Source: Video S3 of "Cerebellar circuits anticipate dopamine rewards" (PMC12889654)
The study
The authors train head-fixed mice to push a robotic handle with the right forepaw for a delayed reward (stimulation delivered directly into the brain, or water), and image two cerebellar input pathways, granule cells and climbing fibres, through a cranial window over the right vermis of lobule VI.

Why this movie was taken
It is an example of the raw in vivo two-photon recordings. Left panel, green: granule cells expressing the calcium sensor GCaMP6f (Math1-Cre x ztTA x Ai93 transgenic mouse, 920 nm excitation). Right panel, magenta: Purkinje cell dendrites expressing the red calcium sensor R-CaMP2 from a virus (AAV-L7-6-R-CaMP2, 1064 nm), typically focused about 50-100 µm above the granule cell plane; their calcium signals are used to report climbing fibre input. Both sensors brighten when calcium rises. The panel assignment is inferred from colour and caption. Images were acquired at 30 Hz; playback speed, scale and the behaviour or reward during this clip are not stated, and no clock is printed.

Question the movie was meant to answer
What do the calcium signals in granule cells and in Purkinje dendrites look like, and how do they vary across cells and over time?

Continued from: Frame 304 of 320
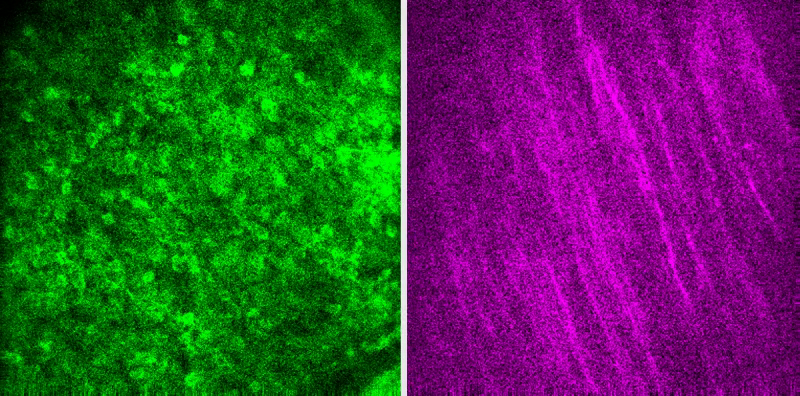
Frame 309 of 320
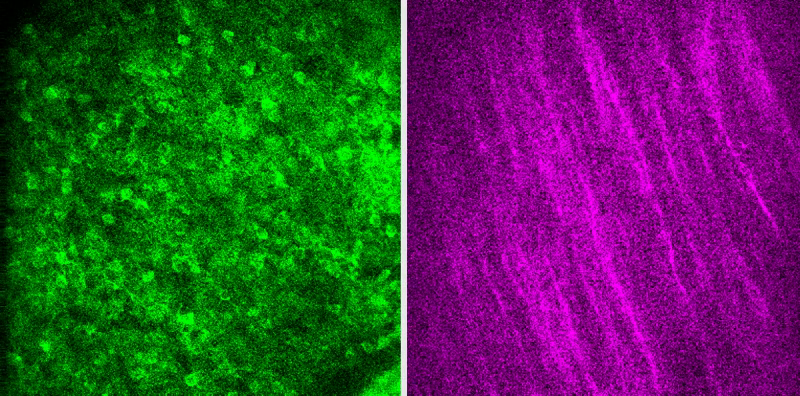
One far-side Purkinje cell probably receives a climbing fibre input that the long mid-field cell does not share. R-CaMP2 in this far-side dendrite changes from a diffuse band to a continuous bright line, building from frames 306 to 309. The long dendrite's lower stretch thins meanwhile, as expected if its calcium is still being cleared. The tissue returns to place and the granule cell layer sharpens over the same frames, so restored focus may add to the rise, but it would not easily dim the long cell. The edge dendrite, with its distal stretch visible throughout, strengthens farther along its length by the current frame, after the far-side rise began, so here it follows instead of leading.

The granule cells bright at frame 304 lose much of their GCaMP6f signal over these frames, at different rates: the brightest keeps almost half of its rise, while the two that started last fall to about a fifth or a quarter of theirs. Stable neighbours favour the end of a burst. The decline is gradual and starts while the tissue is still displaced in some cells, so a depth shift alone is a poor explanation. The dense patch at the margin returns to its earlier level but stays bright, suggesting sustained activity or high resting signal.

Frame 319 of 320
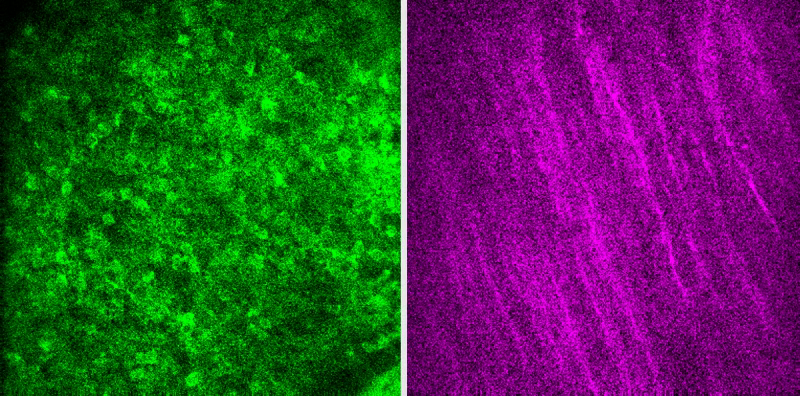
The edge Purkinje cell probably receives a full climbing fibre input just after the far-side response. Its R-CaMP2 signal peaks at frames 311 to 312 as a broad upper band continuous with a bright distal stretch, then fades to a thin remnant by the current frame. The far-side dendrite is already more diffuse at the edge cell's peak, confirming that the edge cell follows here and that its lead is only a tendency. The far-side cell's lower stretch sharpens again around 314, perhaps from a second input, with the thin neighbour rising at 315; both then dim. A different far-side dendrite becomes clearer along its upper stretch around 316, while the long mid-field cell keeps a low signal without a clear new peak.

Granule cells have returned close to baseline apart from the soma that was brightest, which is still fading, and the marginal patch stays bright. The tissue is steady, yet the dendrites keep responding. This again shows climbing fibre transients without a granule cell burst. Across the clip, dendrites respond in frequent, partly shared transients. The widest granule cell bursts instead come in episodes when the tissue shifts, and only some of these, as at 42, 169 and 297, coincide with broad dendritic volleys.

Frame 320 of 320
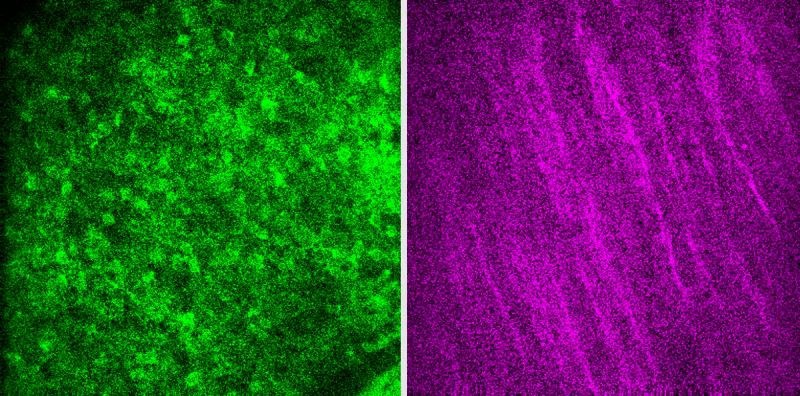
No Purkinje cell shows a new climbing fibre response in this last step. The long mid-field dendrite, the edge cell's distal stretch and the diffuse far-side dendrites keep nearly the same R-CaMP2 pattern, with only a slight, field-wide loss of contrast like the one that recurs every 32 frames. The cells are therefore probably between complex spikes, with resting sensor signal and some leftover calcium still outlining the dendrites.

Granule cells also hold their arrangement, and the marginal patch stays bright. Slightly fainter soma outlines across the layer fit the same extra grain better than many cells falling silent together. Because single-frame flicker can be this large, the smallest changes and two-frame delays I described earlier are less secure than the dendrite-wide rises and granule cell bursts that lasted several frames.

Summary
Purkinje cells receive two inputs here. Granule cells relay mossy fibre activity through many weak parallel fibre synapses, while a climbing fibre triggers complex spikes and dendritic calcium entry. Over 320 frames, R-CaMP2 repeatedly rose along much of individual dendrites and mostly faded within two or three frames, probably reporting climbing fibre inputs. Each dendritic region showed roughly 9 to 15 large transients. Neighbours often took turns, but broad volleys occurred near 8, 42, 74, 169, 184, 201, 236 and 297; a central dendrite dominated at 127 and 223, and the row was mostly quiet from about 80 to 103. Two dendritic groups responded in succession at 273 and 280. The clip ended without a new volley.

Many granule cells kept a stable mosaic of bright and dim somata, but others gave clear bursts. Single cells flared near 11, 109 and 143, and wider groups near 42, 164, 170, 207, 236-250 and 297-305, with some somata doubling in brightness. The wider bursts came when the tissue shifted, so the mouse was probably moving, though its behaviour is not shown.

The frame time is uncertain. R-CaMP2 decay has been modelled at about 150 ms (PMC11343686), longer than the transients here would last at 30 Hz, and a comparable movie in that study was downsampled sixfold in time. Frames probably cover more than 1/30 s, so intervals are best left in frames.

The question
The movie answers this largely by example. In Purkinje dendrites, calcium signals are brief, dendrite-wide and repeated, with some signal persisting between events (320), and they vary between neighbours: compare the edge dendrite at 118, the central dendrite at 127, the long one at 131 and the far-side band at 223. Peaks in different dendrites fall within one frame of each other about twice as often as chance, and still more often than chance when the tissue is steady. In granule cells, resting GCaMP6f differs strongly from soma to soma, and a minority give transients lasting about 3 to 15 frames, often in groups (compare 229, 249 and 301).

The two populations rise together at some movement episodes (42, 169, 297), but granule cells also burst with little dendritic response (249), and dendrites respond with granule cells at baseline (273, 280). Their averages correlate weakly, and this disappears once tissue displacement is taken into account. Without behavioural timing, the movie cannot show reward-related activity, exact rates or whether steadily bright somata are firing.

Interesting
1. Purkinje cells form changing partnerships, responding together at 201 but only in part at 206 and 223, and in two successive groups at 273 and 280. This could mean loosely coupled olivary neurons. I am fairly sure of the changing groups, but unsure of the cause. Longer recordings compared with shuffled event times, and recordings after blocking olivary gap junctions, would test it.

2. Granule cells burst in groups when the tissue moves, especially at 236-250 and 297-305. Mossy fibre input about the animal's movement is likely, since granule cells become widely active during locomotion in other work (PMC3411825). A focus shift contributes to the small rise of the whole layer, but the large bursts are confined to single somata, are staggered in time and have few dimming counterparts. I am moderately confident. Handle and body tracking, with a calcium-insensitive reference marker, would test it.

3. A dense granule cell patch at the layer margin stays bright throughout, with a modest rise at 301-304 and a clear flash of one soma at its border near frame 11. Its resting brightness could reflect sustained mossy fibre drive, high sensor expression or densely labelled tissue. I am sure it persists, but not why. A calcium-insensitive reference marker and silencing of mossy fibres would distinguish these.

